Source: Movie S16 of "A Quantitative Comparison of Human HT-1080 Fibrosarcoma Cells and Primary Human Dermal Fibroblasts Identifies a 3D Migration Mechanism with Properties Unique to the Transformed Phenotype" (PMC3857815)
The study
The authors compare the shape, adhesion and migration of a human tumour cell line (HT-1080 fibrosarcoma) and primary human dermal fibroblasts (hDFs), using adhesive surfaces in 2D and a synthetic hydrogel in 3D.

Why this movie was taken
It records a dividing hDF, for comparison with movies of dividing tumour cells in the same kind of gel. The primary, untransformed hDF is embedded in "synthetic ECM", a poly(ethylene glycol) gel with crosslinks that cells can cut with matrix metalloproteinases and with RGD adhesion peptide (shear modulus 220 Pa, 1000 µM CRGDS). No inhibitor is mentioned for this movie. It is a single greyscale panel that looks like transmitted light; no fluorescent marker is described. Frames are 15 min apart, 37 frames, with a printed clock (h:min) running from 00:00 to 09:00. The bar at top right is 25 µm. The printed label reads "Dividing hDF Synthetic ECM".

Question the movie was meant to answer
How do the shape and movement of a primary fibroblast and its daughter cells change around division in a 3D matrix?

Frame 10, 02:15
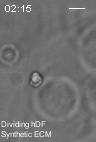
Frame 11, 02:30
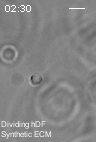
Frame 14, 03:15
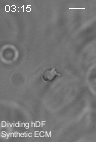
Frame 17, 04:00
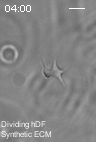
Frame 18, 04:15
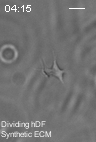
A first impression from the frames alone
Daughters stay joined through hours of re-spreading, then part within one frame interval. Seen: two lobes appear at 02:15. Two parts re-spread with separate arms from 03:30 and are still joined by a narrowing strip at 05:45. By 06:00 a gap of about 50 µm separates them and both have jumped outward. Established: an intercellular bridge can outlast furrowing, and in cultured cells it can be cut by ESCRT or broken by traction. Inference: the daughters rebuild opposed anchorage while tethered, and the stored tension throws them apart when the link fails. The link could instead be a simple adhesive contact, and the 02:15 lobes could be a bleb, which would shorten the joined period.

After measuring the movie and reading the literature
Sister fibroblasts re-spread while joined, then part
In the one filmed skin-fibroblast division, the two daughters grew new arms for at least two and a quarter hours while they still looked joined, then were about 50 µm apart in the next picture 15 minutes later; the paper already shows this, and jumps as large occur later when the cells are no longer joined.

What cannot be tested comes first: this film has no membrane, midbody or force marker, is taken every 15 min, and shows one fibroblast division. The identity of the link, its tension and the speed of recoil are out of reach.

What is seen, in 1 of 1 hDF division: the mother rounds by 01:00. From 03:30 two parts with separate arms look joined in ten consecutive frames, to 05:45. At 06:00 no strip is resolved and the near edges are about 49 µm apart. A static bead moves under half a pixel, so this is not drift. The start at 02:15 is not secure: the next frames show a single disc and a single rounded body. The joined re-spreading lasts at least 2.25 h and at most 3.75 h. The strip is a broad taper and does not narrow cleanly in my profile.

The jump was the heart of the tension claim, and the test went against it. Over four measurement settings the right cell moves 17.5-19.3 µm and the left 16.5-21.2 µm at parting, both outward. But the unlinked right cell later moves 21.0-27.2 µm in one interval, and the unlinked left cell 17.1-18.2 µm. Figure 3A and Movie S2 show ordinary hDF rear release in one frame. Ordinary release is therefore enough to explain steps of this size. What still favours a loaded link is only that both sisters moved in the same interval, in opposite directions, after smaller steps just before. A sideways overlap of already separate sisters also remains possible.

In the two tumour divisions, parting is also delayed (2 of 2), re-spreading while joined appears in one (HT-1080), and a large recoil in none: HT-1080 sisters step about 3.6-3.8 µm at parting. No second fibroblast division is available.

The paper says that protrusions form before the daughters complete abscission, and Fig S9H prints this cell joined and then parted. It gives no duration or recoil in the passages I read. Human fibroblasts on fibronectin take 2-3 h to finish cytokinesis, traction can break their bridges after a suspension hold, and sisters are known to pull while respreading. Yet stretching under FAK inhibition did not break the bridge, so rupture should not be assumed.

Verdict: the joined re-spreading and parting are real in this one cell and already in the source. The stored-tension reading is untested and weakened by the step ranking. What is left as new is a duration and a gap from a single division.

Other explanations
(1) Loaded link fails and stored tension throws the sisters apart: about 25%. For: simultaneous opposite steps, opposed arms, known traction between sisters in 2D. Against: the step is not the largest for the right cell and matched by a later left step; S3 steps are under 4 µm; no tension measured. (2) Abscission earlier, with sisters only adhering or overlapping in projection, then migrating apart: about 20%. For: broad taper, sisters at different focal contrast, no membrane marker, much thinner neck in S3. Against: outline runs smoothly into both at frames 23-24. (3) Slow separation within the interval: cannot be excluded and compatible with the best reading; 49 µm in at most 15 min means only at least 3.3 µm/min. (4) Drift or splice: under 3%; a focus change may exaggerate the left cell's move (its contrast and area rise at frame 25). (5) Fragmentation of one multipolar cell rather than division: under 5%, because full rounding comes first.

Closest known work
Nearest: PMC3857815 (source, opened): same cell; re-spreading before abscission stated and figured. Left over: only the timing (2.25 h secure), the 49 µm gap and the same-interval two-sided step, n = 1. PMC5823655 (opened): human BJ fibroblasts on 2D fibronectin break the bridge by traction after a suspension hold; same force idea, but 2D and perturbed. PMC5058720 (opened): about 90% of adherent BJ cells finish in 2-3 h; under FAK inhibition migration stretches the bridge without breaking it, which speaks against simple rupture. PMC9730121 (opened): review; 3T3 daughters pull while respreading and parting, HeLa bridges recoil when cut. PMC7142149 (opened): mouse primary fibroblasts divide without ESCRT-III, also on low stiffness. PMC6414652 (opened): sudden recoil jumps of single fibroblasts in fibrous 3D matrices, no sister. PMC4872764 (opened): division in 3D collagen; cites a study of 3T3 division in fibrin that I did not find.

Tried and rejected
Step ranking under 4 settings: removed my earlier view that the parting step was outsized. Drift: rejected by bead tracking. Residual thread at frame 25: not seen, but a sub-pixel thread cannot be excluded. Automatic masks broke on interference fringes; their 30.8 µm gap at frame 25, which goes against 49 µm, was discarded because the right mask swallowed fringes. Automatic neck width: noisy, no trend. hDF-versus-HT-1080 gap comparison (49 against 13 µm): dropped as a claim, n = 1 each and different frame intervals. Fibrin 3T3 division paper: not found.

